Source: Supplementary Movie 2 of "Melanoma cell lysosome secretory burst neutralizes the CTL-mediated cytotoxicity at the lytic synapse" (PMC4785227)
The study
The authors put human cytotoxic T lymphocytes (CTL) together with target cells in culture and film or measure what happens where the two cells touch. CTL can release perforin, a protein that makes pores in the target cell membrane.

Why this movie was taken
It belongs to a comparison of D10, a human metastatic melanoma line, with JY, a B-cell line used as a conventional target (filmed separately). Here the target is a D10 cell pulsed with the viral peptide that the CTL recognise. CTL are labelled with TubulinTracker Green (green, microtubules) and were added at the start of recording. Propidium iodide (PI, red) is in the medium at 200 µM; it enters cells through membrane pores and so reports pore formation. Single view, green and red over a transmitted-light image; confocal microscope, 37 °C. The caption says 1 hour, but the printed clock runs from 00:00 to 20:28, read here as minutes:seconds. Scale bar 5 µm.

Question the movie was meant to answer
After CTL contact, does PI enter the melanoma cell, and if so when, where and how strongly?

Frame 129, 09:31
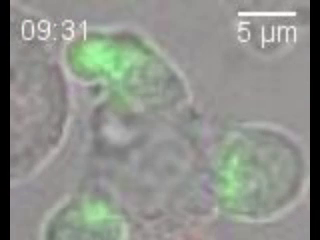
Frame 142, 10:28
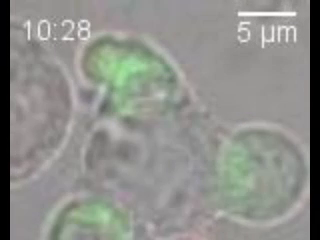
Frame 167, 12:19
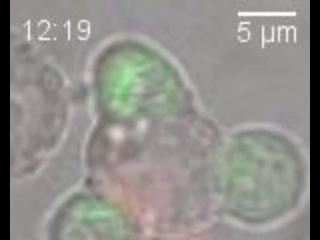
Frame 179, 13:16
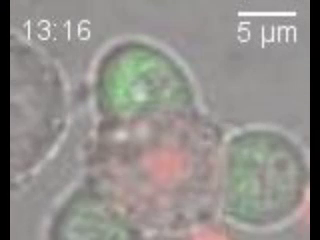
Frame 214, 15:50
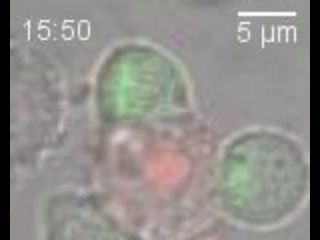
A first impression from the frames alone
Of three CTL facing the D10 cell, only the second shows PI entry at its border, about five minutes after its first apparent touch. Seen: the D10 interior is PI-free at 11:40 and through 11:55. A PI streak starts at the second CTL's border at 12:00, grades inward by 12:14-12:19, and reaches the centre by 12:48. No comparable streak starts at the first or third CTL, although both were in contact and the third already had microtubules at its interface. Established: perforin pores admit PI locally before it diffuses and binds RNA or DNA. Inference: one CTL delivered an effective hit while two polarised CTL did not, so the outcome may depend on the individual CTL or on the patch of target membrane rather than on contact time or visible polarity. Hits outside the optical section remain possible.

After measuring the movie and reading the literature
Of three attacking T cells, one visibly hits
In one filmed melanoma cell touched by three killer T cells, a damage-reporting dye first came in beside one of them, while no entry was seen beside another that had turned its microtubules towards the target minutes earlier.

What cannot be tested comes first: there is one optical plane, no degranulation reporter and a field cut through the lower CTL. Which cell hit, and whether the others truly did not, is inference from one D10 cell.

Three CTL press on this cell: right, lower left and above. Dye enters first beside the lower one (1 of 3 borders). The signal there goes from a weak fringe to a clear streak at 12:00-12:14 while the centre and the other borders are dark; the centre follows within about 25 s, and the top and right borders last, filled from within. At frames 163-166 the lower border reads 32-38 against 7-10 at the others; anything below about 12 at the right border would be missed. Earlier excursions at the lower border, up to 19 at frame 153, mean that a trickle may have begun before 12:00.

A local perforin hit from the lower CTL is the simplest account. Debris is unlikely because onset lies away from the dead cell and two frames before the edge; an attacker below the frame is not excluded.

The reader's contrast needs narrowing. Only 1 of the 2 silent CTL was polarised. The right CTL's tubulin faced D10 most strongly at 08:14-09:55 and had weakened to +0.25 by 12:00, similar to the lower CTL's +0.20; the top CTL was not polarised. Contact ages overlapped, and the 4-6 min lag matches the paper's D10 mean of about 5 min, so chance timing suffices. A red patch at the right border from 18:28 might be a later hit, but it appears together with a fall at the centre and a jump in green. I therefore claim first entry only.

In the JY movie, 2 of 2 CTL show entry at their borders: the first weak, while still unpolarised (-0.07), the second strong, just after polarising (+0.4). Local and unequal entry repeats; a silent polarised CTL does not (0 of 1). The JY second CTL speaks against calling polarity irrelevant; over five CTL the relation is mixed.

Fig. 1d prints the streak, without comment on which CTL hit in the passages read. Failure of many activated contacts, polarity without granule delivery and differences between CTL are known. What remains is one same-target comparison, worth a test with z-stacks, a degranulation reporter and many cells.

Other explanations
(1) Chance timing: all three CTL competent, the lower one first. For: contact ages overlap, wide waiting times in Fig. 1e. Against: no clear later entry at the top or right in the next 8 min, though a weak one could be masked. About 0.4; compatible with the main reading. (2) Earlier out-of-plane hit at the right or top CTL being the real first entry: not testable in one plane; against, those borders fill from within. About 0.2. (3) Unseen attacker below the frame, or the dead red cell at the bottom edge. For: the streak reaches the edge at frame 164 and the edge ROI flickers 7-16 before onset. Against: onset is two frames earlier and away from the dead-cell spot, and signal moves into the D10 centre. Off-field attacker about 0.15; debris alone below 0.05. (4) Colour bleed or compression: a faint fringe precedes 12:00 with excursions up to 19, but the later rise to 32-38 propagates. Below 0.03. (5) A later right-CTL hit, which would break 'only the second': right inner red rose from 17 to 30-35 at frame 249 (18:28) and stayed at 24-32 afterwards; in the same frame the centre fell from 55 to 39 and right-CTL green rose from 26 to 43, with whole-cell mean flat. Focus step or redistribution more likely; true hit about 0.15-0.2. The claim is therefore kept only for first entry, not for the whole movie.

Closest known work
Nearest, PMC8410835 (opened; Weigelin 2021): perforin-dependent Ca2+ events start at the CTL-tumour contact; only 40% of Ca2+-positive CTL contacts with B16F10 gave one; several CTL contact one target sequentially or simultaneously. Same: local hits, most activated contacts fail, shared targets. Differs: Ca2+ reporter and mouse melanoma, no tubulin polarity of neighbouring CTL in the passages read. PMC2791175 (opened; Jenkins 2009): centrosome polarises even when weak signal recruits no granules, so polarity without a hit is known; differs in varying peptide strength rather than CTL sharing one target. PMC7867409 (opened): granule load of individual clonal CTL dictates killing; same laboratory. PMC13670589 (opened): multi-hit killing with hit delivery rate-limiting. PMC7386628 (abstract only). What is left as new: only the side-by-side comparison of polarity and PI entry for CTL on one human melanoma cell, n = 1.

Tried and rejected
Dead-cell debris as source; colour bleed as the main rise; duplicate frames, about one in 15 (harmless); 'two polarised CTL did not hit' (top is not polarised); late right-border red as a proven second hit (left open); contact time as discriminator (contact ages overlap); polarity as a simple predictor (5 CTL, mixed).

